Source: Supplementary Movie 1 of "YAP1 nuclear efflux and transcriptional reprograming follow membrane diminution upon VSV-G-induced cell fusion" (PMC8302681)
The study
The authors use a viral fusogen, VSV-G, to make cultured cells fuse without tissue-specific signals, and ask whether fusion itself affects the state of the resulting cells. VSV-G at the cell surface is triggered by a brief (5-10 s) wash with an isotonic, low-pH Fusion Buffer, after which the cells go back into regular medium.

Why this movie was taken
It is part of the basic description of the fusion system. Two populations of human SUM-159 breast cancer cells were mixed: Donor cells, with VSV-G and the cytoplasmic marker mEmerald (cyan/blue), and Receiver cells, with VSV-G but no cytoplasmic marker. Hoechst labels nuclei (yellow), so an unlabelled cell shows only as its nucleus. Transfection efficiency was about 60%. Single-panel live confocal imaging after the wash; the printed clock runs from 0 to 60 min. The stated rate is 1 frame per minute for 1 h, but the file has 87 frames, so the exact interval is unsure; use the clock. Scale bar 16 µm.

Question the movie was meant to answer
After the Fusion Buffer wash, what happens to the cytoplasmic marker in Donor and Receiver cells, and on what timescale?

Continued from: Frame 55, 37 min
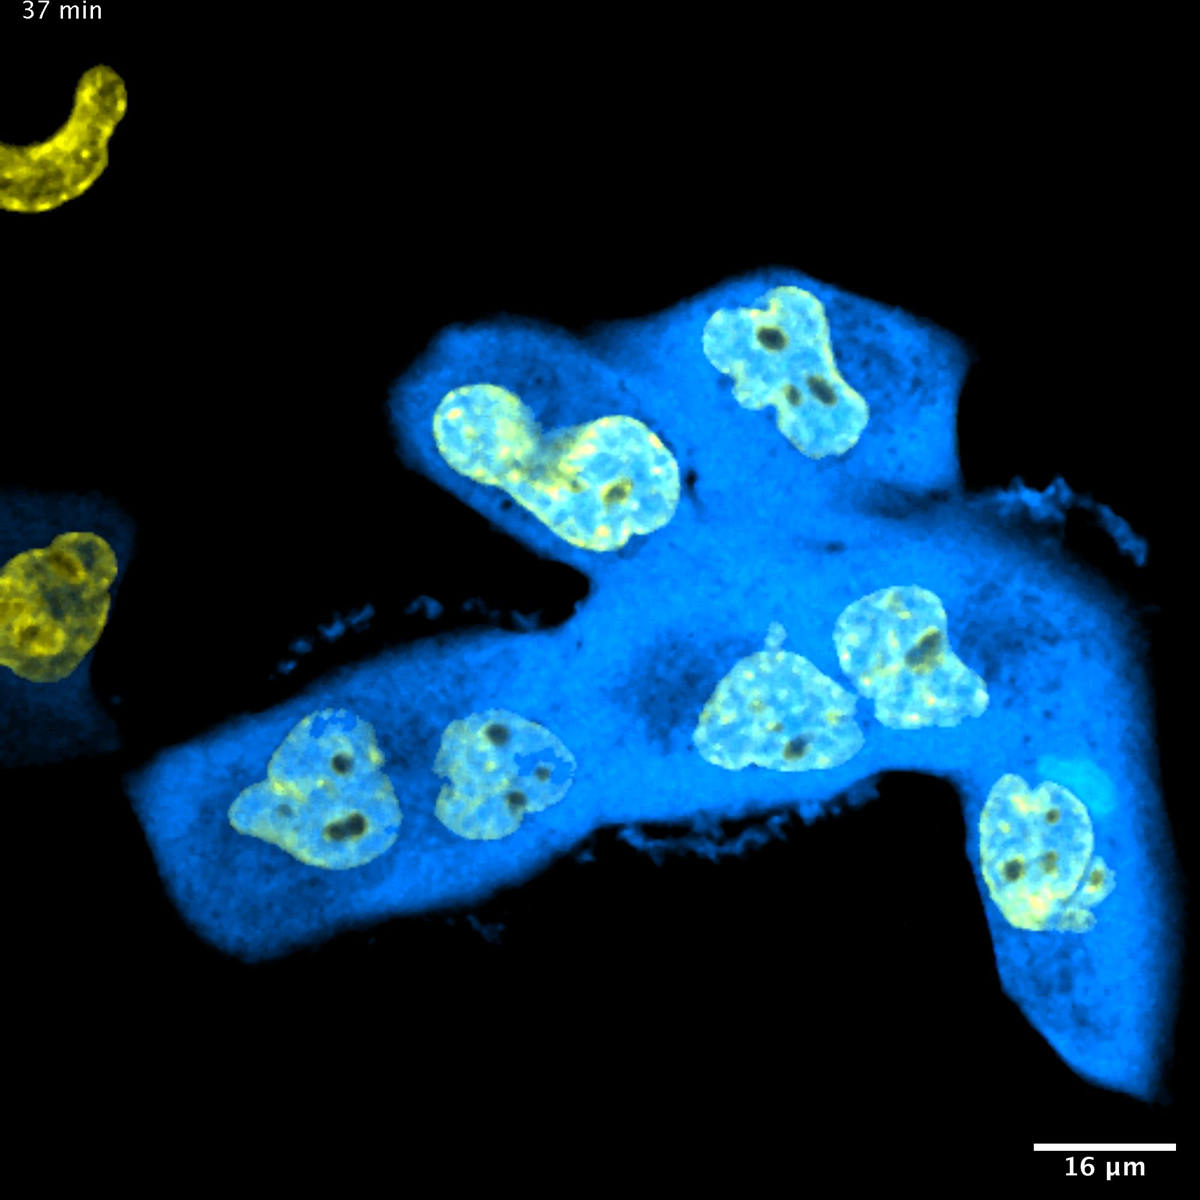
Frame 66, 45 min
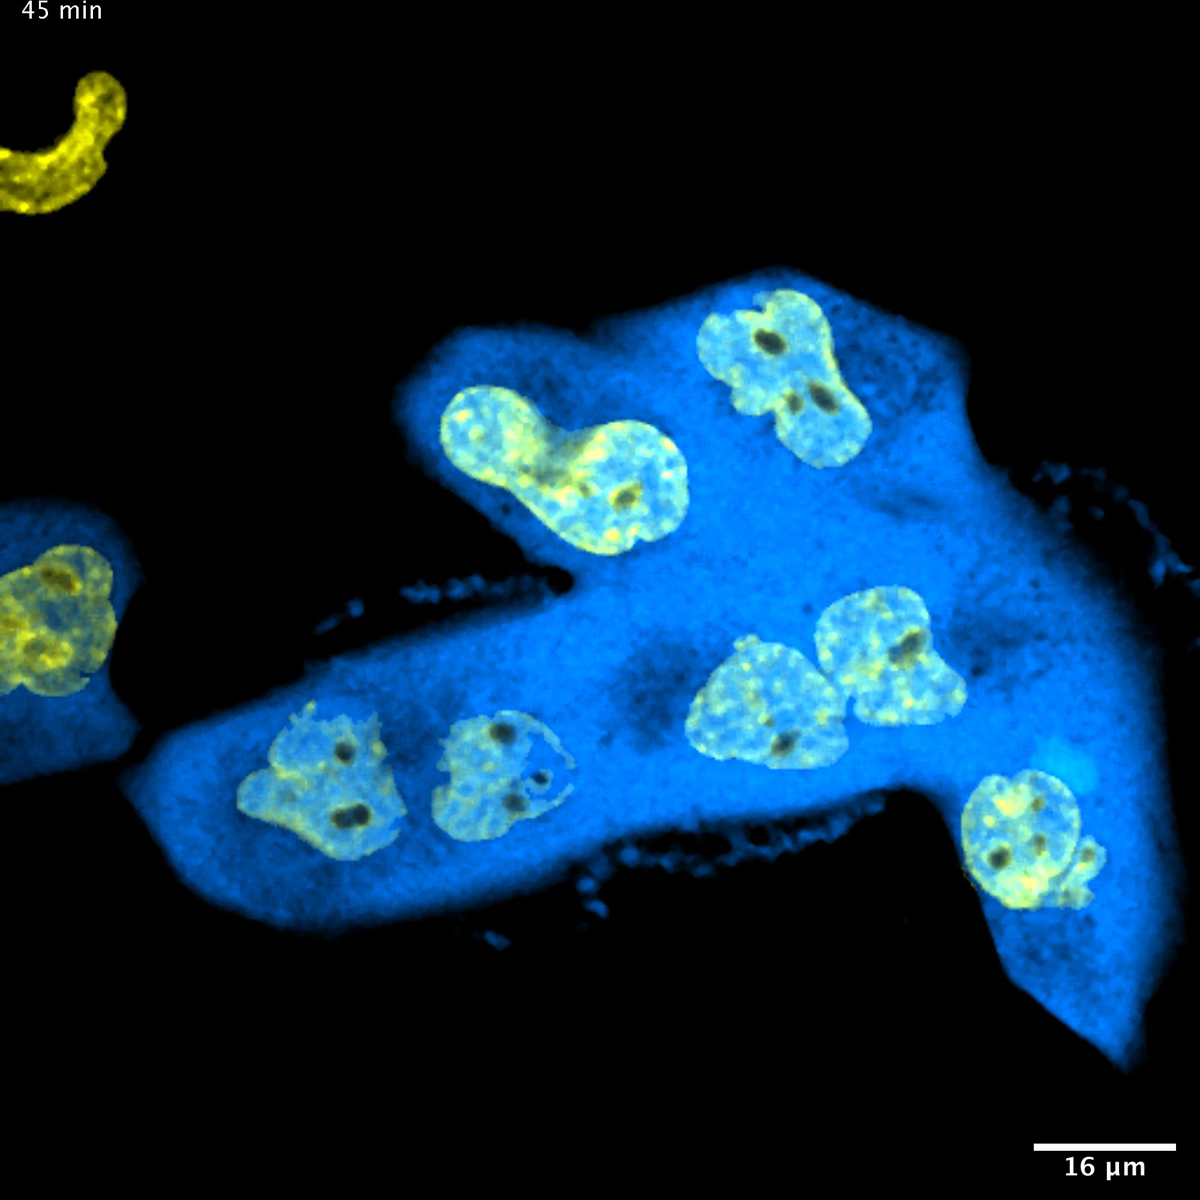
The late-joining cell keeps filling with mEmerald, while the main syncytium erases what is left of its old cell borders. The late cell's cytoplasm roughly doubles its signal, reaching about 60% of the spindle end's level. Its nucleus gains nearly threefold and is catching up with its cytoplasm. Early Receivers filled within a few minutes, so this cell's connection is probably narrow or indirect. The corner facing the spindle cell's end draws into a point almost touching it, but a dark gap remains with no detectable marker in it, so the filling goes on without any visible bridge there.

In the syncytium, the slit beside the bilobed nucleus and the one between the upper Donor and the blebby cell disappear, and the notch below the upper Donor fills into a smooth slope. Widening junctions and cortical tension would both do this; in fused U2OS cells from the same study, thick actin bundles line the concave edge between the partners. The opposite arm's tip retracts another 4 µm or so and the spindle end rounds up. Most nuclei shift only about 2 µm, but the middle and blebby cells' nuclei come into contact at about 39 min and stay together. Ruffles persist, the one beside the upper Donor moving outward. The upper distant cell remains unlabelled.

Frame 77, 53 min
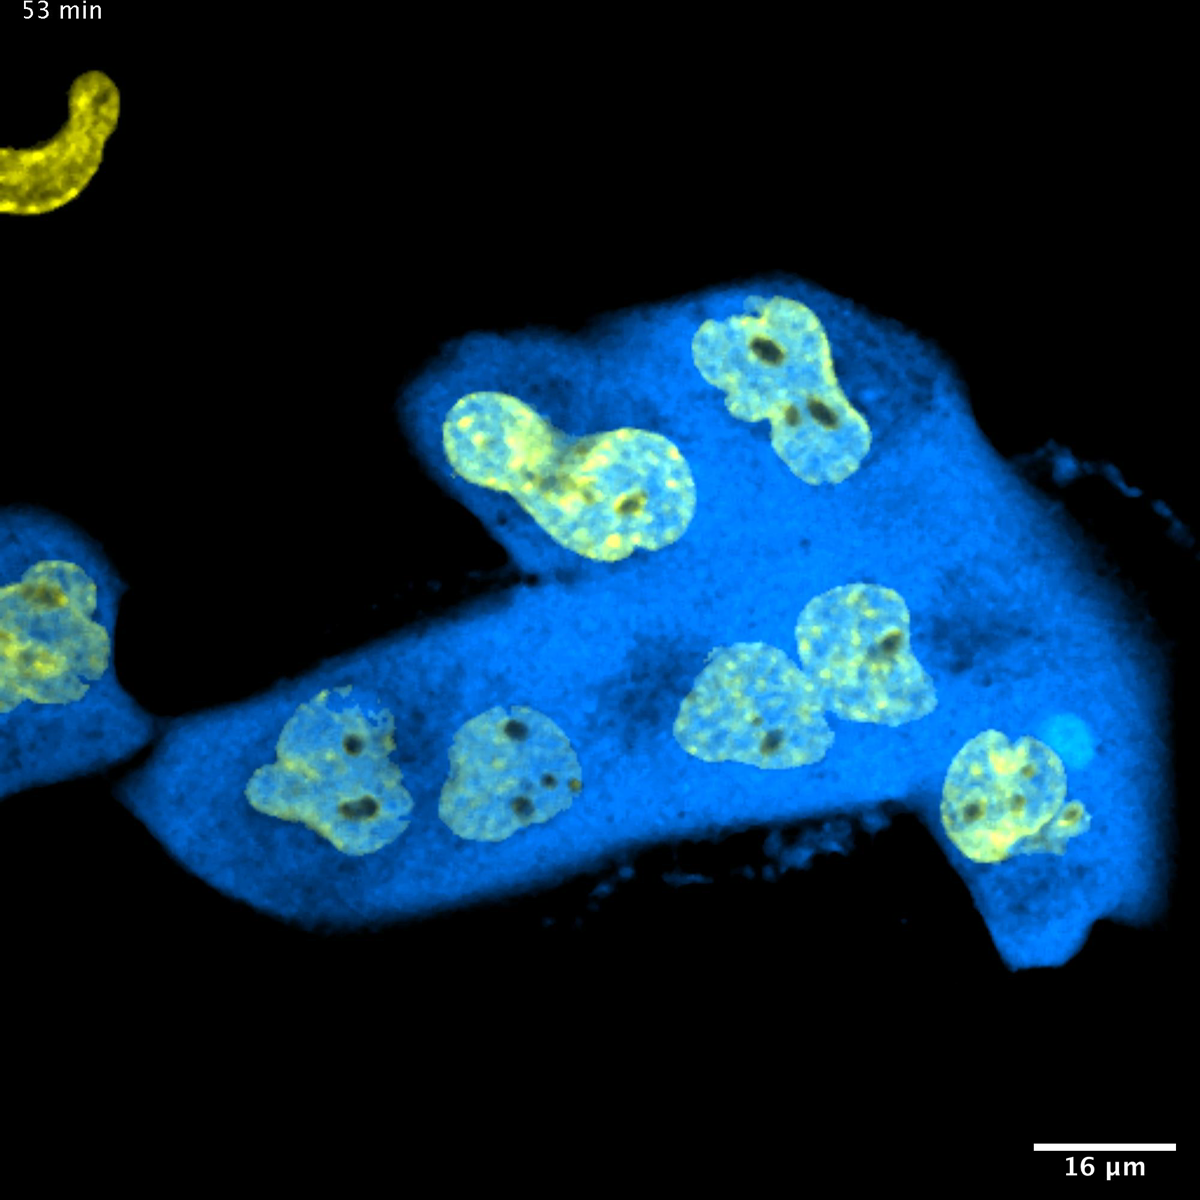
The syncytium keeps pulling in its opposite arm, first abruptly and then slowly. The pointed tip jumps back about 8 µm between 45 and 46 min, leaving a blunt end that retreats only a few more micrometres by 53 min. Like the upper Donor's earlier recoil, this suggests an adhesion released under tension, followed by slower actomyosin contraction. The arm's nucleus moves about 5 µm toward the body, probably carried by the contracting cortex and cytoplasm, while the other nuclei move less. The cleft below the bilobed nucleus fills by about 5 µm as its ruffles fade.

mEmerald keeps building up in the late-joining cell, whose nucleus has now drawn level with its cytoplasm. By 53 min its cytoplasm reaches about 90% of the spindle end's level. The cell's upper corner meets the spindle end only from about 50 min, and a dark slit still separates most of the interface. Most of the filling therefore came before this contact could be seen, and it does not speed up afterwards, so marker probably arrived by another connection, outside the plane or the view. The upper distant cell remains unlabelled. The once-patchy chain nucleus looks nearly whole, supporting the artefact reading.

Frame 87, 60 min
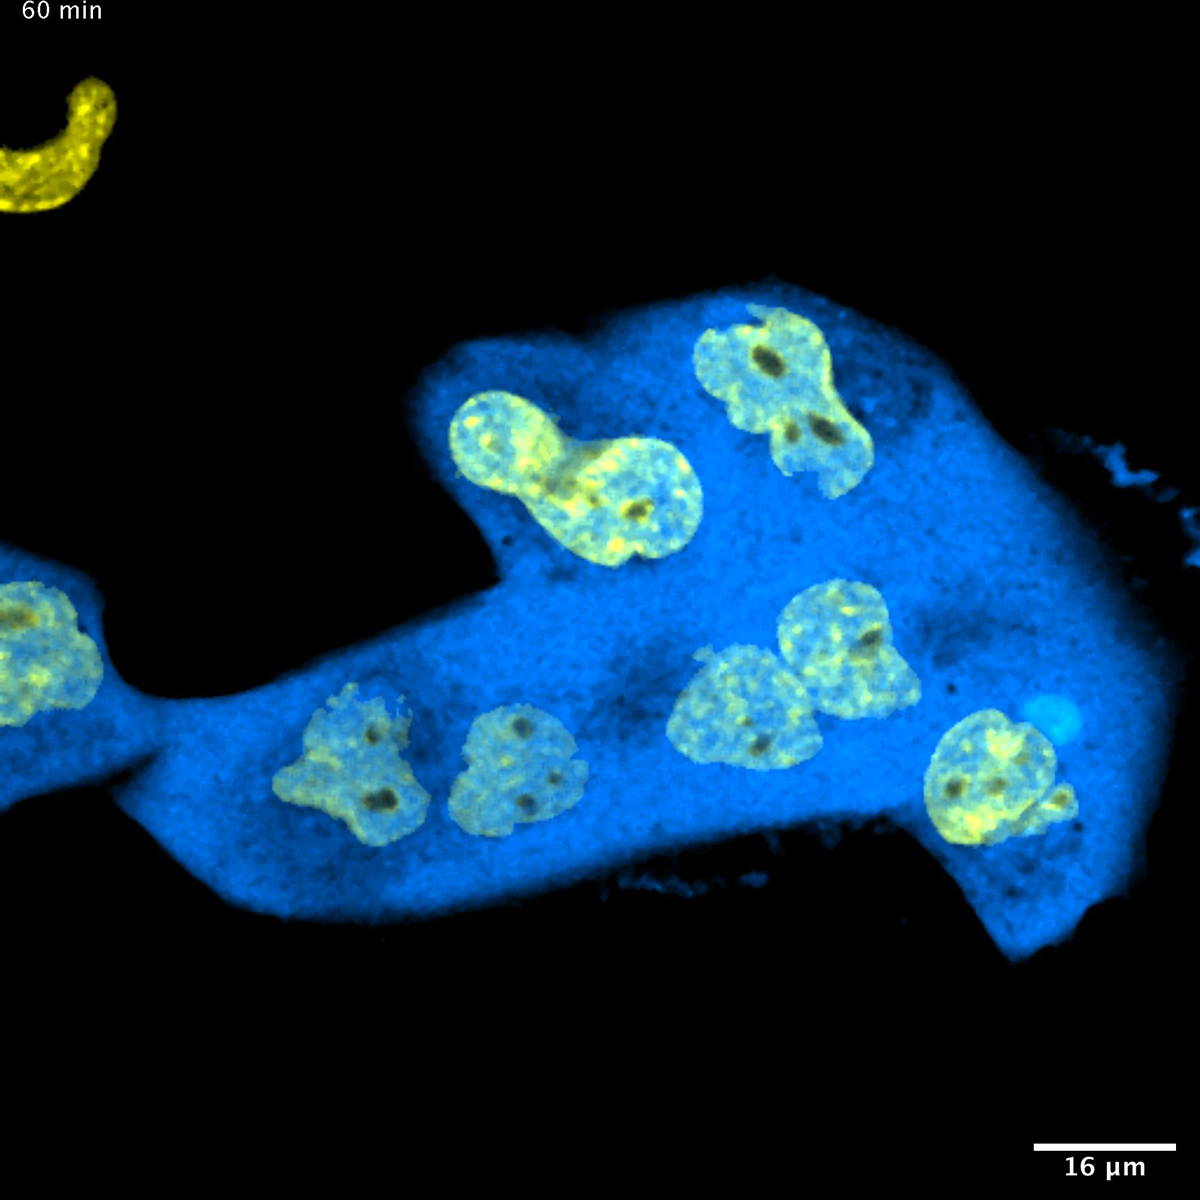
The late-joining cell now connects broadly to the syncytium, but this visible bridge came after most of its marker had arrived. The corner contact grows by about 57 min into a continuous band of mEmerald-filled cytoplasm roughly 6–7 µm wide, with a smooth concave upper margin, while a slit persists below. Pore expansion, with membrane tension rounding the rim, would produce this shape, although overlapping edges cannot be excluded. The late cell's upper edge draws in about 5 µm at the same time, perhaps as tension passes through the new bridge. Its cytoplasm changes little as the bridge widens, because it already nearly matched the spindle end, and its nucleus now matches too; both stay dimmer than the syncytium's centre, as the spindle end does, probably because these regions are thinner.

The syncytium keeps remodelling: the cleft below the bilobed nucleus smooths out, the arm's outer edge retracts, and the spindle nucleus shifts about 3 µm inward. The nuclei keep drawing closer together, but only the middle and blebby cells' nuclei touch.

The upper distant cell shows no detectable marker after an hour. It may lack VSV-G or a fusing neighbour. Fusion here thus began within minutes for most cells, but connected one neighbour only after about half an hour.

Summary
VSV-G, briefly activated by acid, merges facing membranes, and soluble mEmerald then reports continuity between cytoplasms. At 0 min, two bright Donors hold most of the marker, and a dim, blebby neighbour is probably a Receiver already filling. Marker enters its neighbour within the first minute, the bilobed cell and next chain cell by 2 min, and the spindle cell at about 4 min, while the Donors dim. Lower brightness farther down the chain suggests that narrow junctions limit flow at first. From about 12 min borders disappear, probably as pores widen, and relative cytoplasmic levels are steady from about 25 min. Nuclei fill minutes later than cytoplasm, consistent with slow passage through nuclear pores. The seven-nucleus syncytium meanwhile pulls in its processes, then rounds up at nearly constant area: gaps close by 45 min and ruffles form, probably through actomyosin contraction and membrane tension. Its nuclei draw closer, and two touch from about 39 min. An eighth cell joins late, with faint marker by 27–30 min and clear filling by 37 min, well before its corner meets the syncytium at about 50 min and a broad bridge appears by 57 min. One cell stays unlabelled.

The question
MEmerald leaves the Donors and fills neighbouring Receivers within minutes of the clock's start, reaching a stable distribution across seven joined cytoplasms by about 25 min. Donors lose signal as Receivers gain it, so the marker is shared and diluted. Receiver nuclei lag their cytoplasm by minutes. Frames at 0–7 min show first transfer, 14 min the merging borders, 22–30 min the approach to equilibrium, and 30–60 min the late cell. The movie answers the question clearly for this group. It answers only partly for timing in general, because it shows few cells, has no unwashed control, may miss the earliest transfer, and leaves some cell identities and outside contacts unknown.

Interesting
1. One cell joins about half an hour late, and most of its marker arrives before any bridge to the syncytium is visible. It may have been fed through a thin connection outside the plane or a fused cell outside the view, or have stalled at hemifusion before a pore opened. I am confident of the late filling and of this order, not the cause or route. Volumetric imaging of a wider field, with membrane and cytoplasm labelled separately and surface VSV-G stained, would separate these.

2. A round, mEmerald-rich body beside the lower Donor's nucleus stays about 1.5–1.7 times as bright as the surrounding cytoplasm to 60 min and moves with that nucleus. It dims along with the cytoplasm, though by less, so it may exchange marker slowly or only bleach. It could be an aggregate or a partly closed compartment. I am fairly sure it persists, unsure what it is. Photobleaching recovery and lysosomal, aggresome and nuclear-envelope markers would test this.

3. Processes recoil abruptly (18–19 and 45–46 min) and the seven nuclei draw together, their mean separation falling from about 56 to 41 µm between 7 and 60 min, yet only two come into contact. Fusion may redistribute cortical tension quickly and gather nuclei more slowly. I am confident of the movements, but the link to fusion is a guess. Myosin inhibition, microtubule disruption and acid-washed cells lacking VSV-G would test it.

